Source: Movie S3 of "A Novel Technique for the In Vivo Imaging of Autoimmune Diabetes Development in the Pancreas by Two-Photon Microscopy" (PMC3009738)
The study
The authors surgically expose the tail of the pancreas in living, anaesthetised mice, with its blood supply maintained, and use two-photon microscopy to film immune cells and islets during induced autoimmune diabetes.

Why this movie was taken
To film transferred immune cells and beta cells together in the live pancreas. Recipient mice express GFP (green) and the viral antigen LCMV-GP in their beta cells. They received unpurified splenocytes from P14 mice expressing DsRed (red); most are assumed to be CD8 T cells specific for that antigen. Disease was induced with GP33 peptide, CpG and poly I:C, and filming was on day 7–8 after transfer, before clinical onset. Three side-by-side panels show islets at different stages of disease. Each is a maximum projection of 15 planes, 11 µm (left), 12 µm (middle) or 7.2 µm (right) apart. One frame per minute, printed clock 0 to 59 min. Scale bars 20 µm, at a different magnification in each panel. Breathing motion was corrected by image registration.

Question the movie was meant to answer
How do the red cells move and contact the green beta cells, what happens to the green signal over the hour, and do the three islets differ?

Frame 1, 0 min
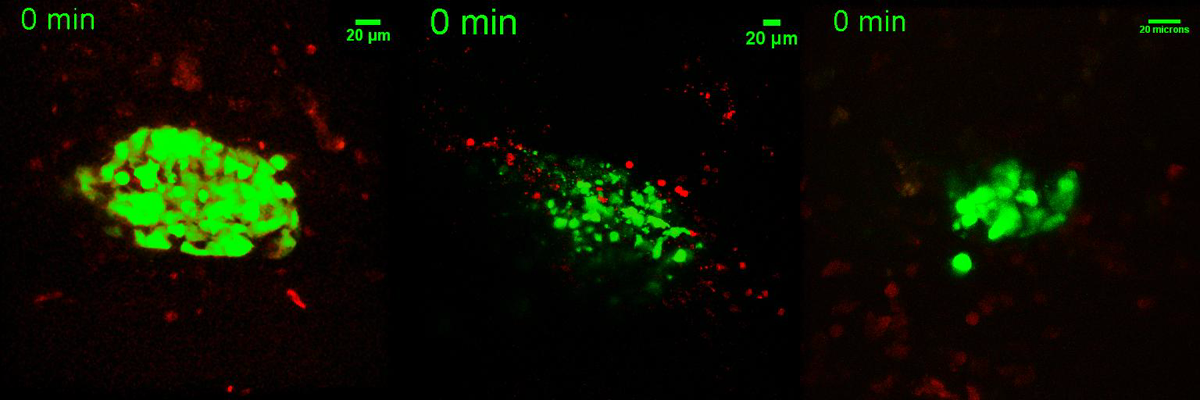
A pancreatic islet is a small endocrine organ in which beta cells sense glucose through a dense capillary bed and secrete insulin into it. Here the beta cells make GFP together with LCMV-GP, so peptides from that viral protein can be shown on their MHC class I. Transferred DsRed cells, mostly presumed P14 CD8 T cells, recognise GP33 on MHC class I; peptide, CpG and poly I:C primed them. From other work, such effectors leave vessels, search the tissue and kill with perforin, granzymes and cytokines. The movie tests how they search, whether they stop at beta cells, and whether GFP is lost.

The three islets already differ. In the left one, beta cells form a compact, nearly continuous mass, with dark gaps that are probably capillaries and non-beta cells, and only sparse DsRed signal outside. In the middle one, GFP is broken into scattered bodies, some smaller than a whole cell and possibly debris, while round DsRed cells gather along the margin and a few overlap it. In the right one, only a small cluster of beta cells and one rounded, detached cell remain visible, with DsRed cells mostly in the surrounding tissue. This suggests progressive beta-cell loss, although overlap in a projection does not prove contact, and imaging depth could also dim or hide GFP.

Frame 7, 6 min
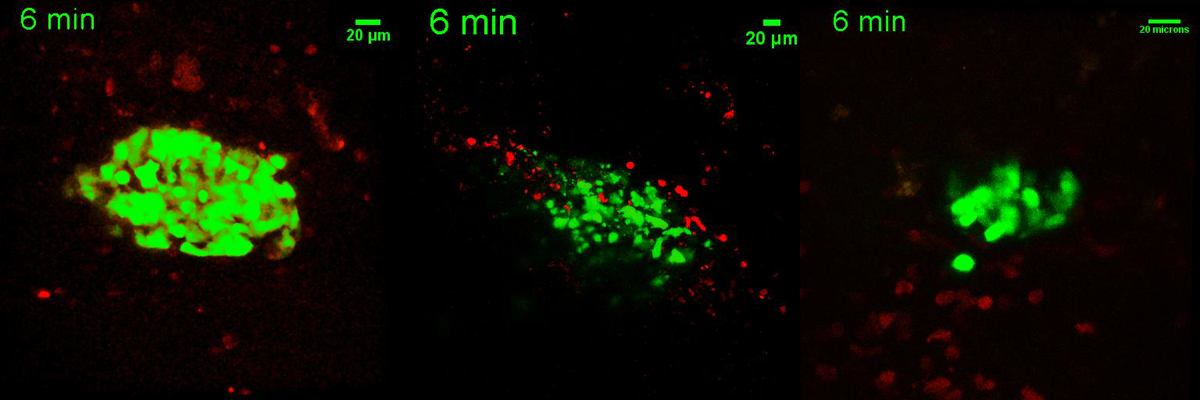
The DsRed cells around the most depleted islet (right) are crawling through the tissue like searching T cells, while no beta cell visibly loses GFP. Just outside this remnant, several cells lengthen, bend and round up again, shifting by roughly a cell diameter in some minutes and pausing in others. This fits actin-driven amoeboid migration, and the differing paths argue against simple tissue drift. Faint cells appear near the remnant's lower edge but none clearly stays there, so lasting contact is not shown; they may lie at another depth.

In the middle islet, many marginal DsRed cells hold their places, while a few near one edge stretch or regroup, possibly because they are held by antigen or adhesion, though coarser magnification hides small steps. Below the compact islet, an elongated cell rounds up within a minute, moves about 20 µm toward the islet while fading, and is gone by 5 min. It probably crawled to a depth outside the imaged volume, and its approach ended in no visible contact.

The main GFP bodies persist in all three islets, including the detached rounded cell, which argues against rapid, widespread beta-cell lysis over these six minutes.

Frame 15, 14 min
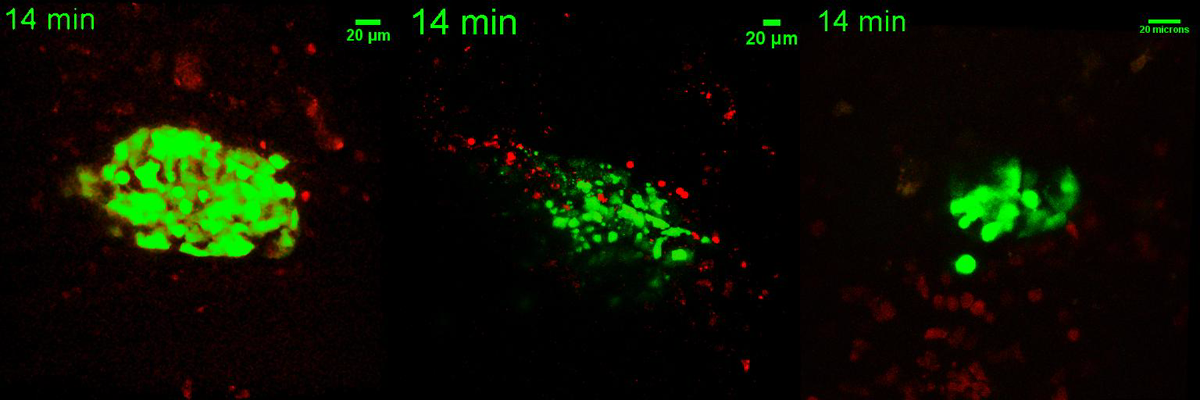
Beside the depleted islet (right), DsRed cells now behave in three ways, consistent with effector T cells switching between searching and stopping. One spiky cell stretches toward the remnant between 6 and 9 min at roughly 12–15 µm/min, if it is the same cell in each frame, while a rounded neighbour does not move, arguing against tissue drift. A third cell creeps up to the remnant's outer lower edge and, from about 11 min, lingers there elongated. This is the best candidate contact on this remnant so far. It could be probing for GP33 on MHC class I, but the projection does not prove touch. Other cells regroup into a short row below the detached beta cell, perhaps guided by matrix or a small vessel.

A DsRed cell also reaches the flank of the compact islet at 11 min, rounds up against it by 12 min and then stays fixed, a second candidate stop for antigen. In the middle islet, some marginal cells rearrange while others hold.

The main GFP bodies persist in all three, including near both arrested cells, so arrival brings no visible beta-cell lysis within minutes.

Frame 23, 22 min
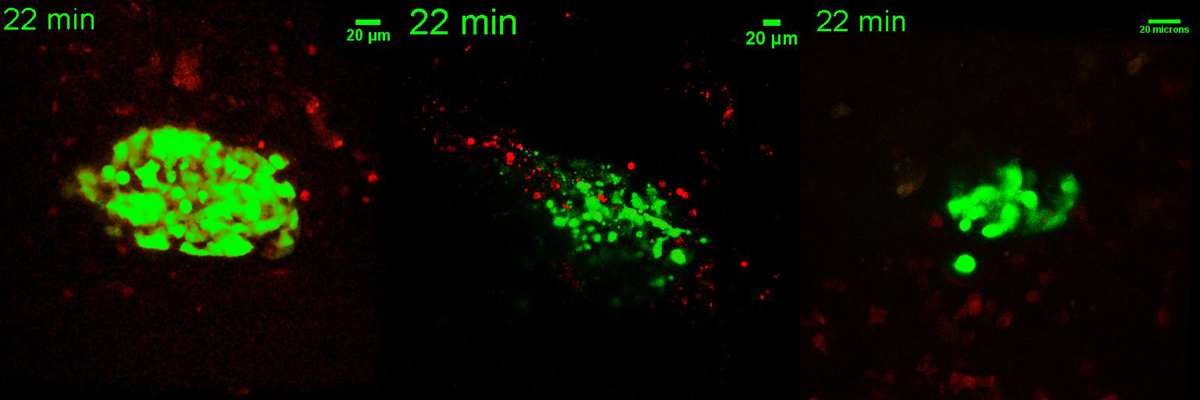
The T cell lingering at the depleted islet (right) ends a stop of about eight minutes, fitting a prolonged but reversible search for antigen. It stays at the outer lower edge through 19 min, changing shape but barely moving, and by 21 min is gone. Faint DsRed signal now overlaps the dim GFP crescent nearby, so the cell may have crawled into or over the remnant, though another cell could be at a different depth.

A second cell migrates upward past the detached beta cell, covering roughly 40 µm between 15 and 22 min, then slows beside the remnant's opposite edge without visibly stopping at the detached cell. The row below breaks up, but one of its cells stays put away from any GFP; it might be held by an antigen-presenting cell, which is unlabelled here.

The main GFP masses persist in all three islets, including the crescent beside the lingering cell, although sublethal damage would not necessarily show. At the opposite edge, where the second cell slows, a spur of the remnant pinches down between about 18 and 22 min until a small rounded GFP body is nearly separate. That could be a beta cell rounding up, early fragmentation, or cells parting as tissue shifts; nothing here ties it to the T cell.

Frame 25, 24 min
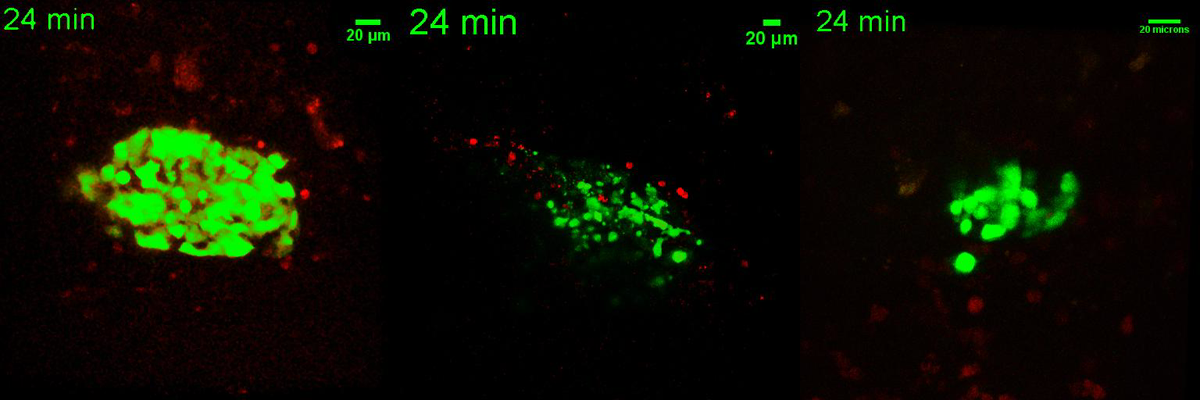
The edge of the depleted islet's remnant (right) is breaking into separate rounded GFP bodies while T cells nearby mix arrest with short bursts of crawling. By 23 min the pinched spur is a free-standing small body, and by 24 min another lobe has parted from the same side. The bodies keep their GFP, so this is not abrupt lysis; beta cells rounding up and losing contact with neighbours, or early fragmentation, are possible. The rest of the remnant and the detached cell keep their outlines, which argues against a simple whole-field focus change.

One DsRed cell lies stretched against that side at 23 min and is gone a minute later, probably to another depth, so contact with the separating body is possible but unproven. Off to the other side, a DsRed cell stretches, moves about 15–20 µm toward the remnant's side of the tissue in a minute, then rounds up and slows. The cell parked below the detached beta cell holds its place, so its arrest does not depend on visible beta-cell contact.

Beside the compact islet, marginal cells hold still. In the middle islet, DsRed falls by about half and GFP by about a fifth in one minute with every body still in place, a detection change rather than killing.

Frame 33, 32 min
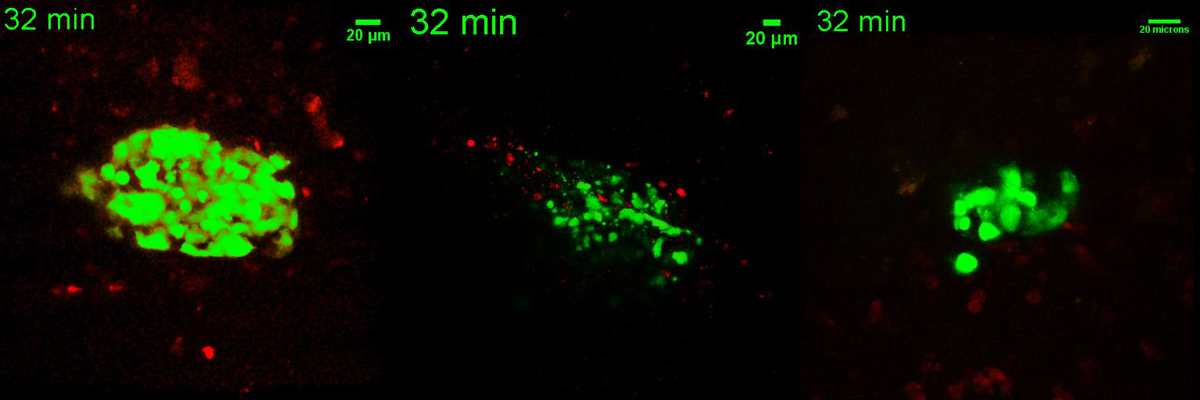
DsRed cells patrol the tissue beside the compact islet (left) more actively now, without accumulating on its beta cells. From 29 min one cell below it, if it is the same cell, crawls away at roughly 15 µm/min, slowing by 32 min. Two elongated cells lie along one line; one advances about 15–20 µm along it while the other barely shifts. A matrix fibre or small vessel may guide them, as both do for diabetogenic T cells in the exocrine pancreas (PMC5990596). The beta-cell pattern stays constant, so these cells probably entered from another depth. The cell that rounded up on the flank at 12 min has still not moved, so stopping and passing happen side by side.

In the middle islet, some marginal cells hold while others regroup.

At the depleted islet (right), a DsRed cell reaches the crescent's outer lower edge by 28 min and stays through 32 min, at the spot where the earlier cell stopped. The remnant keeps loosening: the elongated beta cell at its lower edge rounds up and parts from its neighbours by about 28–30 min, and from 31 min the GFP joining the crescent's two halves thins. Beta-cell injury could do this, as could cells sliding to other depths. The detached beta cell is unchanged, and killing is still not shown.

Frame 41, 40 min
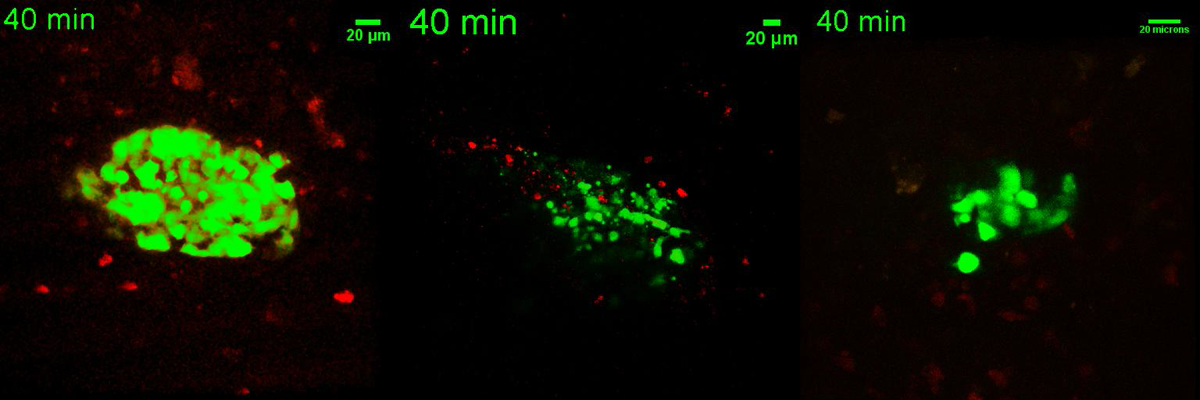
One arm of the crescent at the depleted islet (right) is losing GFP. Its upper arm dims by about a quarter between 32 and 40 min, while the lower half and the main clump stay nearly as bright. Loss confined to one part fits cytoplasm leaking from, or a beta cell dying in, that arm better than bleaching or a whole-field focus change, but a local tilt or a cell sliding out of the volume remains possible. The DsRed cell at the outer lower edge stretches away at 35–38 min, then touches the edge again in projection by 39–40 min. It lies beside the half that keeps its GFP, some 25 µm from the arm that dims, so the movie does not show this cell killing it.

Fast searching dominates beside the compact islet (left). One DsRed cell pauses until 33 min, then crawls away at roughly 17–29 µm/min and leaves the field after 37 min, well above the average of about 7 µm/min for islet-specific CD8 cells in exocrine pancreas (PMC5778106). Another appears at 33 min by the lower corner and drifts outward about 30 µm by 40 min, becoming lobed. The flank cell holds, a stop now of about 28 minutes. Cells use the straight line in both directions, one covering about 35 µm between 37 and 40 min.

In the middle islet, several marginal cells hold while others regroup.

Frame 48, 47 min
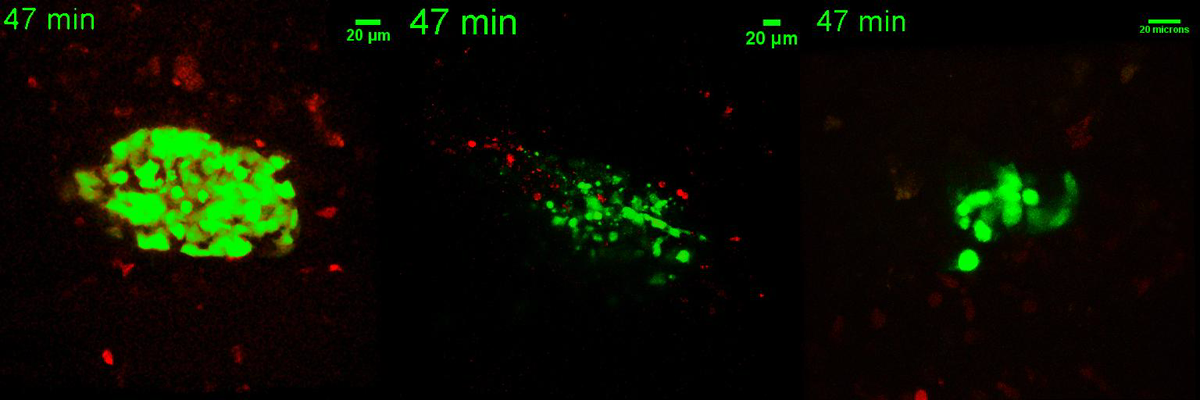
T-cell arrest proves long but reversible beside the compact islet (left). The DsRed cell that settled on the flank at 12 min holds, with only a few micrometres of shift, until 45 min and is gone from there by 46 min, when DsRed signal appears about 18 µm farther down the flank, then shifts outward. If this is the same cell, it detached after about 33 minutes, leaving the adjacent GFP visibly unchanged. A second cell, parked by the opposite lower corner since 38 min, starts crawling along the islet's edge at 45 min. The lobed cell reverses its outward drift and crawls back about 20 µm by 46 min; its separating lobes, and a thin second body from 45 min, suggest more than one cell. Another cell enters from below and advances roughly 20 µm toward the islet in a minute, so traffic runs both ways.

At the depleted islet (right), the DsRed cell is still at the crescent's lower edge at 42 min, then is lost there. Faint DsRed overlaps the crescent from about 44 min, as after the earlier stop, so cells may pass into or over this remnant. The dimming of the crescent's upper arm levels off by about 42 min. Its signal does not rebound, so whatever removed it was lasting rather than a brief focus shift. The detached beta cell keeps its size and now bears a short pointed extension.

Several marginal cells in the middle islet still hold.

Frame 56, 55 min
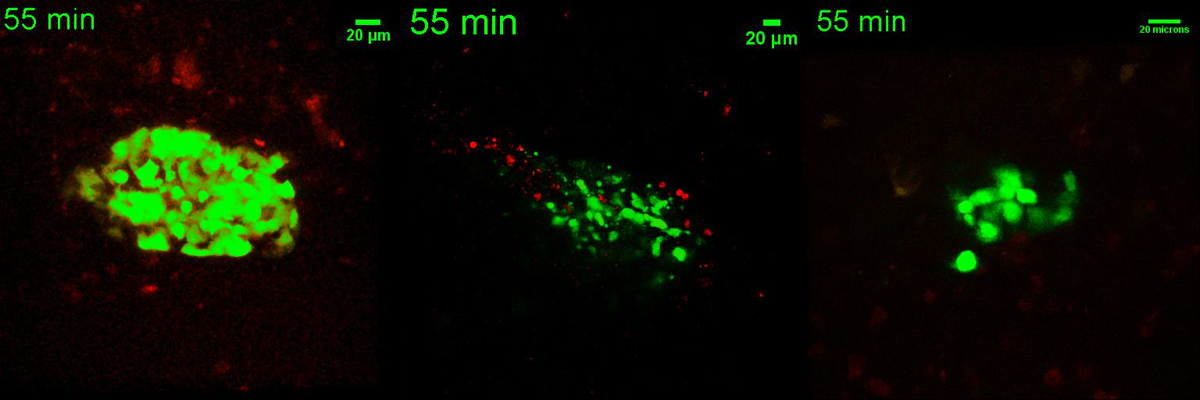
T cells leave the compact islet (left) after their stops rather than settling. The cell last seen moving outward from the flank crawls away by up to about 20 µm/min and leaves the area after 50 min; if it is the cell that held there, even half an hour against the islet did not commit it. A bright DsRed cell below, probably the one last seen heading inward, crawls past obliquely at about 20–30 µm/min and leaves the field after 51 min, so its approach was passing traffic. In other work on this antigen system, P14 cells also wander in and out of islets in a random walk (PMC4983548). Another cell appears at the islet's lower edge at 48 min, changes shape with little movement through 51 min, and is gone by 52 min, perhaps a short antigen check; adjacent GFP stays unchanged. A dimmer cell lingers about 15–20 µm below the islet.

In the middle islet, paired marginal cells stay put, and DsRed cells now sit near one end of the GFP band.

At the depleted islet (right), the crescent remains two bodies joined by weak GFP, with its upper arm thin and dim as it has been since about 42 min. This is lasting local GFP loss, from beta-cell injury or from a cell leaving the imaged depth. A spiky DsRed cell stretches, then fades by 52 min. DsRed cells here have dimmed generally, even ones that never move, so fewer visible cells need not mean fewer cells.

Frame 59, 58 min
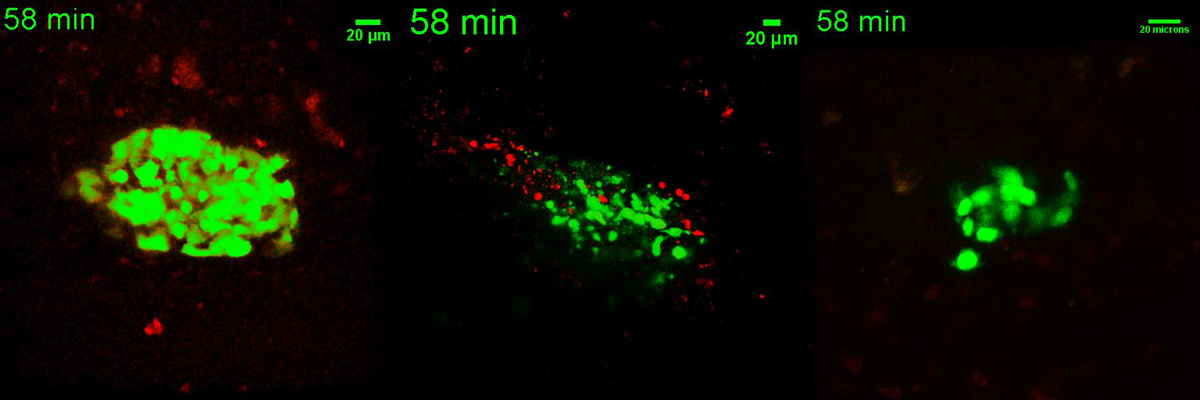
The lingering DsRed cell below the compact islet (left) ends its stop and crawls away, another sign that T cells can pause near beta cells without committing to them. If it is one cell throughout, it shifts only slightly in the first minute, then rounds up into a lobed shape and moves about 25–30 µm outward by 58 min.

In the middle islet, a DsRed cell overlapping the GFP bodies holds its place, as do the paired marginal cells; each has been in the same spot since the start. Antigen or adhesion may retain them, and in another diabetes model CD8 cells inside islets are arrested over 80% of the time (PMC5778106), though cells this still could also be dead. DsRed and GFP both brighten at 58 min with the bodies in place, reversing the drop at 23 min. This is a detection change, not infiltration or recovery of beta cells.

At the depleted islet (right), the crescent's upper arm stays dim and the link to its lower half stays weak, so the change is persistent. At the opposite side, the small beta-cell bodies stand apart from the clump.

Most GFP persists over nearly an hour, but this remnant has lost some locally. Slow beta-cell loss here is plausible; no kill by an identified T cell is demonstrated.

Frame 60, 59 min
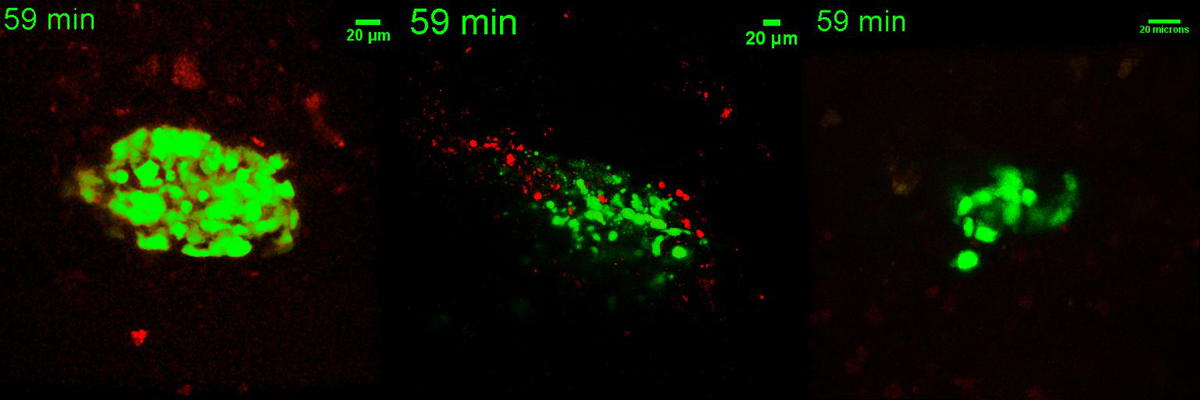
T cells are still searching and pausing in the last minute, with no sudden beta-cell death. Below the compact islet (left), the lobed DsRed cell crawls another 15 µm or so outward while its lobes rearrange, a slower continuation of its departure. A cell against the upper flank barely moves and stretches slightly. Farther out, an elongated streak of signal stays where it has been all hour, so it is more likely a fixed structure, or cells held along one, than a migrating T cell.

In the middle islet, the paired marginal cells and the cell overlapping GFP hold, consistent with retention by antigen or adhesion. At the depleted islet (right), a faint DsRed spot appears beneath the crescent, again at the edge where two earlier cells stopped, but one frame cannot establish contact. The crescent's upper arm remains dim and the small beta-cell bodies opposite remain separate.

Across the hour, T cells roam around the compact islet with a few long stops, and hold far more at the middle islet, while both keep their main GFP masses. Only the remnant changes for good, by slow local GFP loss and separation of its cells, which suits gradual beta-cell damage but does not prove it.

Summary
Beta cells in these islets make GFP and the viral antigen LCMV-GP, and transferred DsRed cells, mostly presumed P14 CD8 T cells, search the pancreas for it. From other work, such effectors kill through perforin, granzymes and cytokines after recognising peptide on MHC class I.

Around the depleted islet (right), T cells crawled by amoeboid shape change from the start. One lingered at the remnant's edge from about 11 to 19 min, and a cell stopped at the same place from 28 to 42 min. Around the compact islet (left), one cell held against the flank from 12 to 45 min, then apparently crawled away; from 28 min others passed at about 15–30 µm/min, some outward and some inward. At the middle islet, at least nine DsRed bodies held their places all hour while others regrouped.

The compact islet kept its GFP. The middle islet dimmed at 23 min and rebrightened at 58 min in both channels, a detection change. The remnant changed lastingly: cells at one side separated into rounded bodies from about 20 to 30 min, and the crescent's upper arm lost nearly half its GFP between about 20 and 42 min without recovering. No kill by an identified T cell was seen.

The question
The movie answers it partly. Movement is clear: DsRed cells alternate crawling and stopping, shown by the passing cells at 32 min, and by the flank cell held from 12 to 45 min (left). Contact is only suggested, by the cells at the crescent's edge at 11–19 and 28–42 min (right) and the cell overlapping GFP all hour (middle), because projections hide depth. GFP is preserved in the compact islet and, allowing for the detection change, mostly in the middle one. In the remnant, GFP-bright area falls by about a quarter. The loss is regional and then levels off, which bleaching or a uniform focus change explains poorly, but a local depth shift cannot be excluded. The islets differ in GFP mass at 0 min and in behaviour: roaming around the compact islet, retention at the middle one, gradual loosening of the remnant. DsRed dims over time on the right even in cells that stay put, so cell numbers there cannot be compared over time. One islet per stage and unequal magnification prevent a firm link to disease stage.

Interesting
First, T cells below the compact islet shared a straight line in both directions (29–43 min). A collagen fibre or small vessel may guide them, since vessels and matrix fibres guide diabetogenic T cells in exocrine pancreas (PMC5990596). I am moderately sure the path is shared, but unsure of its cause. Second-harmonic imaging of collagen plus labelled dextran would test this.

Second, two DsRed cells near the depleted islet stayed put away from visible GFP, one from about 14 to 33 min and one from about 4 min through most of the hour. They may be held by an antigen-presenting cell, by adhesion, or by a beta cell that has lost GFP. My confidence in the arrest is high, in any cause low. CD11c-reporter recipients, a calcium reporter in P14 cells, and MHC class I blockade could separate these.

Third, the crescent arm that dimmed was not the part beside the lingering T cells, and the detached beta cell kept its size as cells passed, though its signal is too bright to reveal modest loss. Damage may build up from several brief encounters, as sublethal hits do in tumour targets (PMC8410835), may come from unlabelled cells or cytokines, or the arm may have moved in depth. The regional loss is clear; its cause is a guess. Longer, deeper stacks with a caspase or calcium reporter in beta cells would help.

